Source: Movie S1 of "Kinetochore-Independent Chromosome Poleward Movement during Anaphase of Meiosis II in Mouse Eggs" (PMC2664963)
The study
The authors inject beads coated with plasmid DNA into mouse eggs arrested at metaphase of meiosis II. The beads carry no kinetochores but induce a bipolar spindle around themselves, so an injected egg can hold two spindles: its own (maternal) one and a bead-induced one. The authors then trigger anaphase and follow both.

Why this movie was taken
It is part of the basic description of live, injected eggs after activation. Many eggs share the field. Red is microtubules (injected rhodamine-labelled tubulin), blue is DNA (Hoechst; beads and chromosomes), grey is transmitted light (DIC). White circles mark the eggs to watch; white arrows mark DNA beads. According to the methods, live eggs were activated with strontium chloride and imaged as confocal Z-series every 7 min at 37°C; that this interval applies to this file is likely but not stated. 20 frames; no clock or scale bar is evident in the frames supplied.

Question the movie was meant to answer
How do the DNA beads, the two spindles and the shape of the egg behave over time after activation?

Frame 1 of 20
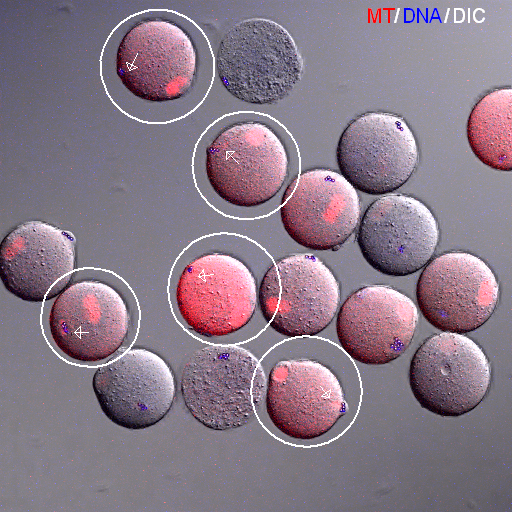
These are mouse eggs held at metaphase II, where Emi2 restrains the APC/C and Cdk1 activity stays high. Strontium normally triggers calcium rises that release this brake: securin and cyclin B are destroyed, sister chromatids part, and the spindle, lying beneath an actin-rich cortex, directs extrusion of a small second polar body. In other work, chromatin alone can organise microtubules and polarise the nearby cortex, largely through Ran-GTP. DNA beads should share that signalling ability but lack kinetochores and sister chromatids to separate, so the experiment asks how much of meiotic exit the spindle and cortex can perform without them.

Most eggs are still nearly spherical, and many hold a compact, tubulin-rich maternal spindle, usually near the cortex, with no separated halves or cleavage furrow. That fits metaphase or very early activation. The beads sit in small clusters, mostly at or near the cortex and well away from the maternal spindle. Tubulin is faint around most clusters and clearer around those of the leftmost circled egg, but two spindle poles cannot be made out at any of them. In the lowest circled egg, the cortex already bulges over both the beads and the maternal spindle, and the uncircled leftmost egg holds its beads in a small protrusion, suggesting that each chromatin source has locally altered the cortex. The brightest circled egg has too much diffuse tubulin to resolve its spindle, and several others carry little label.

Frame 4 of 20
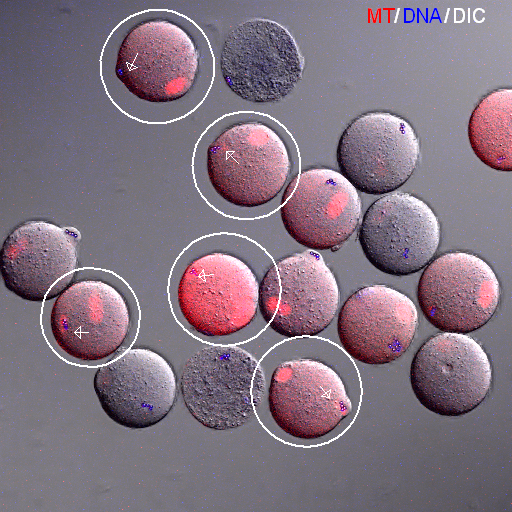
The eggs are deforming their surface locally around the DNA beads while their maternal spindles still look undivided. In the lowest circled egg, the cortex over the beads grows from a small bump into a broad cone, and tubulin is now clearer beside them. The uncircled neighbour of the brightest egg raises a similar cone, and the leftmost egg's bead protrusion becomes more rounded. In other work, DNA beads, but not beads without DNA, raise such cones in strontium-activated eggs even where no spindle forms (PMC2746308), and chromosome-induced caps protrude by calcium-dependent myosin II contraction (PMC3179692). These cones are therefore probably that chromatin-induced cortical response. They could begin polar body-like extrusion, but no protrusion has visibly been cut off.

The response varies: the top circled egg bulges only modestly, and the second sharpens a small peak over its beads, then flattens it again. In the rightmost complete tubulin-rich egg, the beads move closer to the cortex, as bead-spindle migration or rotation might produce. Maternal spindles stay compact, without convincing anaphase midzones, so the bead-side cortex appears to change before obvious maternal division. Chromatid separation itself is unresolved.

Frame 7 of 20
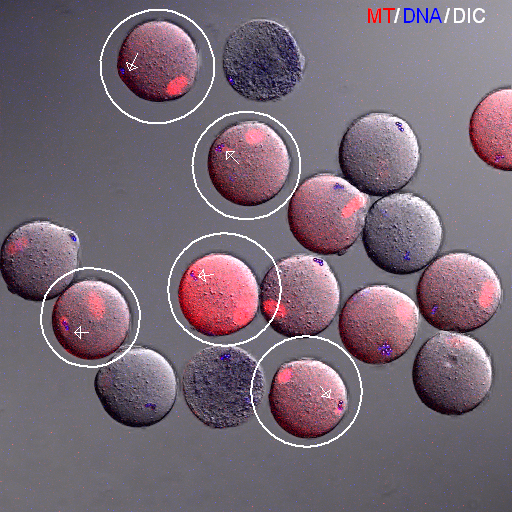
The eggs are pulling their bead-side protrusions back in, while one maternal spindle begins what looks like polar body extrusion. In the lowest circled egg and in the brightest egg's neighbour, the cones shrink steadily until the outline is nearly round, with the beads still inside; the leftmost egg's protrusion and the top egg's slight bulge also subside. This argues against completed polar body extrusion and favours a reversible cone. In other work, cones raised by sperm chromatin without a spindle never reach abscission and later regress, attributed to missing midzone signals (PMC2746308); here cortical tension probably recovers because the bead spindles, where tubulin persists beside the beads, have not yet entered anaphase.

In the uncircled, tubulin-rich egg below and beside the second circled one, the maternal spindle narrows and swings to point at the cortex, which then bulges over its outer end; its visible length does not grow. The beads barely shift relative to that egg, so the spindle itself probably rotated. In other work, this rotation follows anaphase onset (PMC8448345), so the egg has probably entered anaphase, although chromatid separation is not resolved. Most other maternal spindles remain compact, so the eggs are not synchronous.

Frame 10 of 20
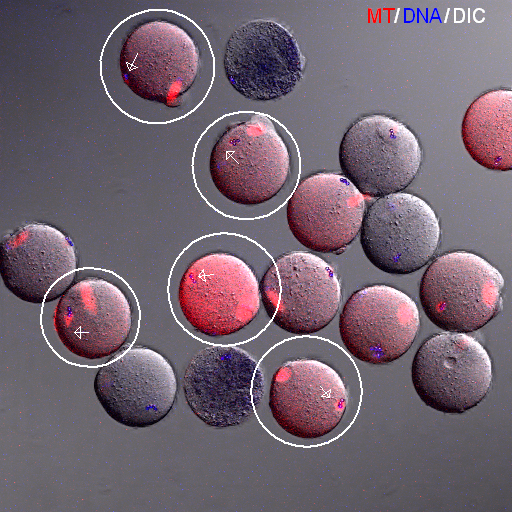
Activated eggs are now carrying meiosis II exit forward from the maternal spindle, at different rates. In the tubulin-rich egg below and beside the second circled one, the spindle first reaches into the bulge, then a waist divides its tubulin, leaving a thin bridge between egg and protrusion. This strongly supports second polar body extrusion, with a contractile ring probably compacting the midzone, though final abscission is not resolved. The top circled egg narrows its spindle, raises two swellings with a dip between them, then turns the spindle and keeps only the swelling over its outer end. In other work, each separated chromatid set raises its own protrusion while the midzone draws in the cortex between them, and rotation leaves one (PMC8448345). The second circled and rightmost complete eggs begin bulging over theirs. The leftmost circled egg's spindle narrows and elongates slightly, consistent with anaphase, while the lowest egg's stays compact.

The bead side builds no comparable protrusion yet. In the leftmost circled egg, however, the beads leave the middle of their tubulin and lie at one end of it just as the maternal spindle narrows, so the bead spindle probably responds to the same anaphase signal. Tubulin strengthens around beads in the lowest and rightmost eggs, and in the rightmost and second circled eggs the beads shift inward.

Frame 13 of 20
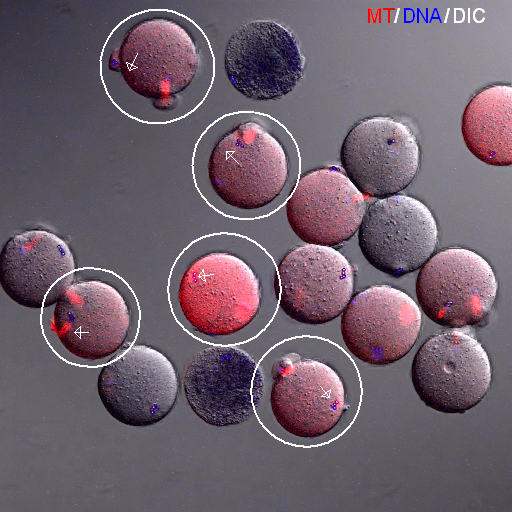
Bead clusters are now moving to one pole of their spindles, and the bead side begins its own extrusion. In the leftmost circled and rightmost complete eggs, the beads leave the middle of their tubulin for the inner end as it stretches toward the cortex, and in the lowest egg they start inward from a spindle that had surrounded them. In the top circled egg the beads go the other way: tubulin lies on their inner side while the cortex bulges over them and rounds into a necked bud holding them. The clusters move whole, as expected without sister chromatids to part. Having no kinetochores, the beads probably travel by pole-directed motors. In the study's companion movie of an egg with dynein disrupted, beads stay enclosed within their spindle although maternal chromosomes segregate, so dynein is a strong candidate; nothing here reports it.

On the maternal side, the lowest circled egg extrudes a lobe with DNA at the spindle's outer end, while the top egg and the egg with the tubulin bridge show DNA at the inner end, consistent with segregated chromatids. In the second circled egg, the beads approach the maternal spindle beneath one bulge, so the two chromatin sources may share a cortical domain. Several eggs remain undivided.

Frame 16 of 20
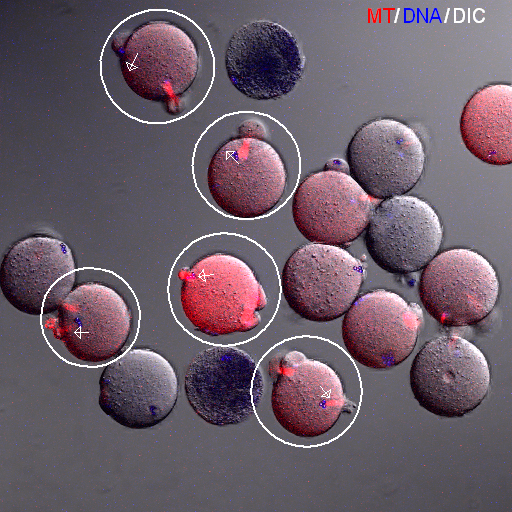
Many eggs are now extruding cytoplasm from both chromatin sites. In the lowest circled egg, the beads travel inward, from about 0.7 to 0.4 of the egg's radius, leaving a stretched bead spindle between them and a small protrusion at its outer end; the leftmost circled egg likewise keeps its beads while pushing out a tubulin-rich bud. Other eggs do the reverse: the egg with the tubulin bridge rounds off a bud containing its beads, and the weakly labelled egg beside it expels its cluster. The brightest egg's neighbour, whose early cone collapsed, begins to bulge over its beads again. The clusters thus go whole one way or the other, as expected without separable sister chromatids. Anaphase-like microtubule remodelling and furrowing therefore seem not to require kinetochores on the bead spindle.

The brightest egg starts late, budding beside its beads as its maternal cortex forms two lobes around a notch; the lowest egg also carries two maternal lobes. That fits one protrusion over each chromatid set, with the midzone pulling the cortex in between them, as described in other work (PMC8448345). Both its sites act within about two frames of each other, as a shared cytoplasmic signal would predict. In the second circled egg, the bud necks in over the spindle while the beads lie along the spindle's inner half and stay inside. Abscission remains unresolved.

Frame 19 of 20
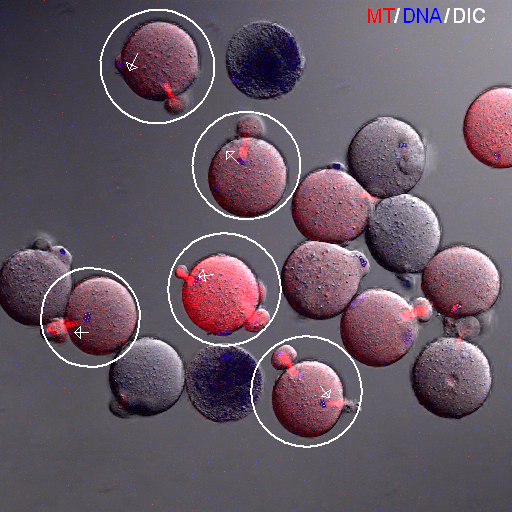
The eggs are now compacting their spindles into narrow necks while cortical tension sorts lasting buds from failing ones. The lowest circled egg rounds up its maternal polar body, with DNA at both ends of the tubulin bridge, good evidence of segregated chromatids. The uncircled egg beside it, carrying a large bead cluster, necks off a maternal bud around a tubulin-rich midzone. The brightest egg turns one maternal lobe into a bud as the other subsides.

On the bead side, the brightest egg pinches off-centre: tubulin bridges the neck while the whole bead cluster moves inward. The leftmost circled egg already holds its beads deep inside, and its bud rounds up around the outer tubulin. This resembles anaphase B-like elongation, with furrowing probably driven by midzone signals rather than kinetochores. In the second circled egg, the beads reach the inner end of the maternal spindle, beside what are probably the retained maternal chromatids; beads on a borrowed spindle would thus also travel to a pole.

Buds that hold their beads diverge: the top egg's sinks to a small bump, and the egg with the tubulin bridge flattens its own, whereas the brightest egg's neighbour and the uncircled leftmost egg enlarge theirs. The failing buds, with little visible tubulin at the neck, perhaps lack a midzone to hold the furrow. Abscission remains unproven.

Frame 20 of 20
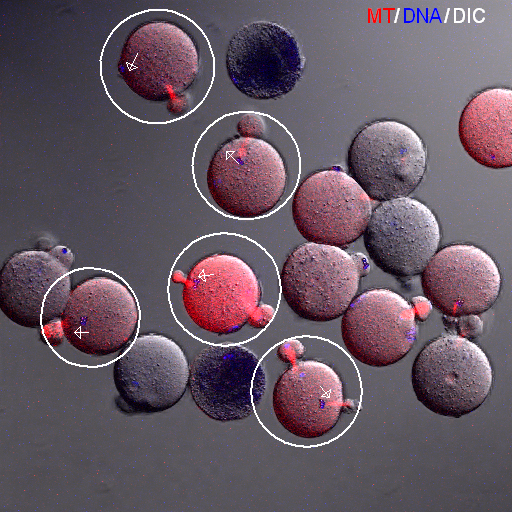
The eggs are ending the movie by settling which buds last. The top circled egg flattens its bead-side bump completely and keeps the beads just under the cortex. The brightest egg reabsorbs its spare maternal lobe; in other work, the protrusion over the retained chromatids collapses in this way late in spindle rotation, as those chromatids move away from the cortex (PMC8448345), so this is probably normal polar body selection. The brightest and lowest circled eggs keep their bead-free buds on narrow tubulin bridges, with the beads retained inside. Maternal polar bodies also persist; tubulin fades in the second circled egg's spindle, probably as microtubules disassemble or compact toward a midbody.

The brightest egg's neighbour, which raised and lost a cone early on, narrows the base of its bead-holding bud and rounds up behind it, and the uncircled leftmost egg keeps a similar bud. Because little tubulin shows at either neck, this weakens my suggestion that such buds fail for lack of a midzone, though dim labelling or a spindle outside the imaged depth could hide one, and both buds are too young to call lasting. DNA without kinetochores can thus support spindle elongation and furrowing, but reliably completed abscission is not shown.

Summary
Strontium normally releases the metaphase II brake, so the APC/C can trigger anaphase. The maternal spindle then directs the cortex to extrude a small second polar body, and chromatin on beads appears to engage the same machinery. Times assume the likely 7 min interval, counted from frame 1.

At first most eggs are round with compact maternal spindles. By about 21 min (frame 4) several raise cones over their beads; by 42 min these are shrinking while one maternal spindle narrows and swings toward the cortex. From 63 to 84 min more maternal spindles turn and protrusions form, and bead clusters move whole to one end of their stretching spindles. By 105 min many eggs are budding at both sites. By 133 min several maternal polar bodies persist on narrow tubulin bridges. The bead side varies: some buds lack beads, some contain them, and others sink back. Midzone microtubules probably stabilise the lasting furrows, but abscission is unresolved.

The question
The movie answers it largely. After activation the beads move together to one spindle pole without kinetochores: inward in the leftmost circled, rightmost, lowest and brightest eggs, outward in the top egg (frames 10–17). In each, this comes within about three frames of the same egg's first maternal anaphase changes, although the eggs differ widely from one another, which suggests one cytoplasmic trigger for both spindles. The lowest egg shows it best: its beads go from about 0.9 to 0.4 of the egg's radius (frames 12–16), and the bead spindle ends as a tubulin bridge to a bead-free bud while the maternal side separates DNA. In the companion movie of a dynein-disrupted egg the beads stay within their spindle, so dynein probably moves them. Egg shape changes twice: transient cones over the beads, then buds at both sites. Bipolarity and abscission are poorly resolved, chromatid separation shows in only a few eggs, timing is uncalibrated, and no bead without DNA is shown.

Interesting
1. Several eggs raise a cone over their beads, relax, and some bud there later (frames 1–7 and 13–20). Beads without DNA raise no cones in other work (PMC2746308), so injection damage is unlikely; the cortex probably responds first to chromatin and then to an anaphase spindle. I am fairly confident of two phases, less of why the first collapses. Test with live actin, myosin and calcium imaging.

2. The pole the beads choose seems to decide who inherits them. Where they go inward, tubulin spans the neck of a bead-free bud (lowest and brightest eggs); the top egg's bead-holding bud fails, yet two others, in the brightest egg's neighbour and the uncircled leftmost egg, remain at the end with little visible tubulin. Sperm chromatin also moves whole to one pole, but mostly outward (PMC2746308). Confidence in a link to bud survival is low. Test by imaging PRC1 and Aurora B and placing beads at set depths.

3. In the second circled egg the beads move beside the maternal spindle, then to its inner end next to DNA, and only one bud forms (frames 7–20). They may ride the maternal spindle to its pole. The approach is clear; the ride is a guess. Test by injecting beads at set distances, with and without dynein inhibition.

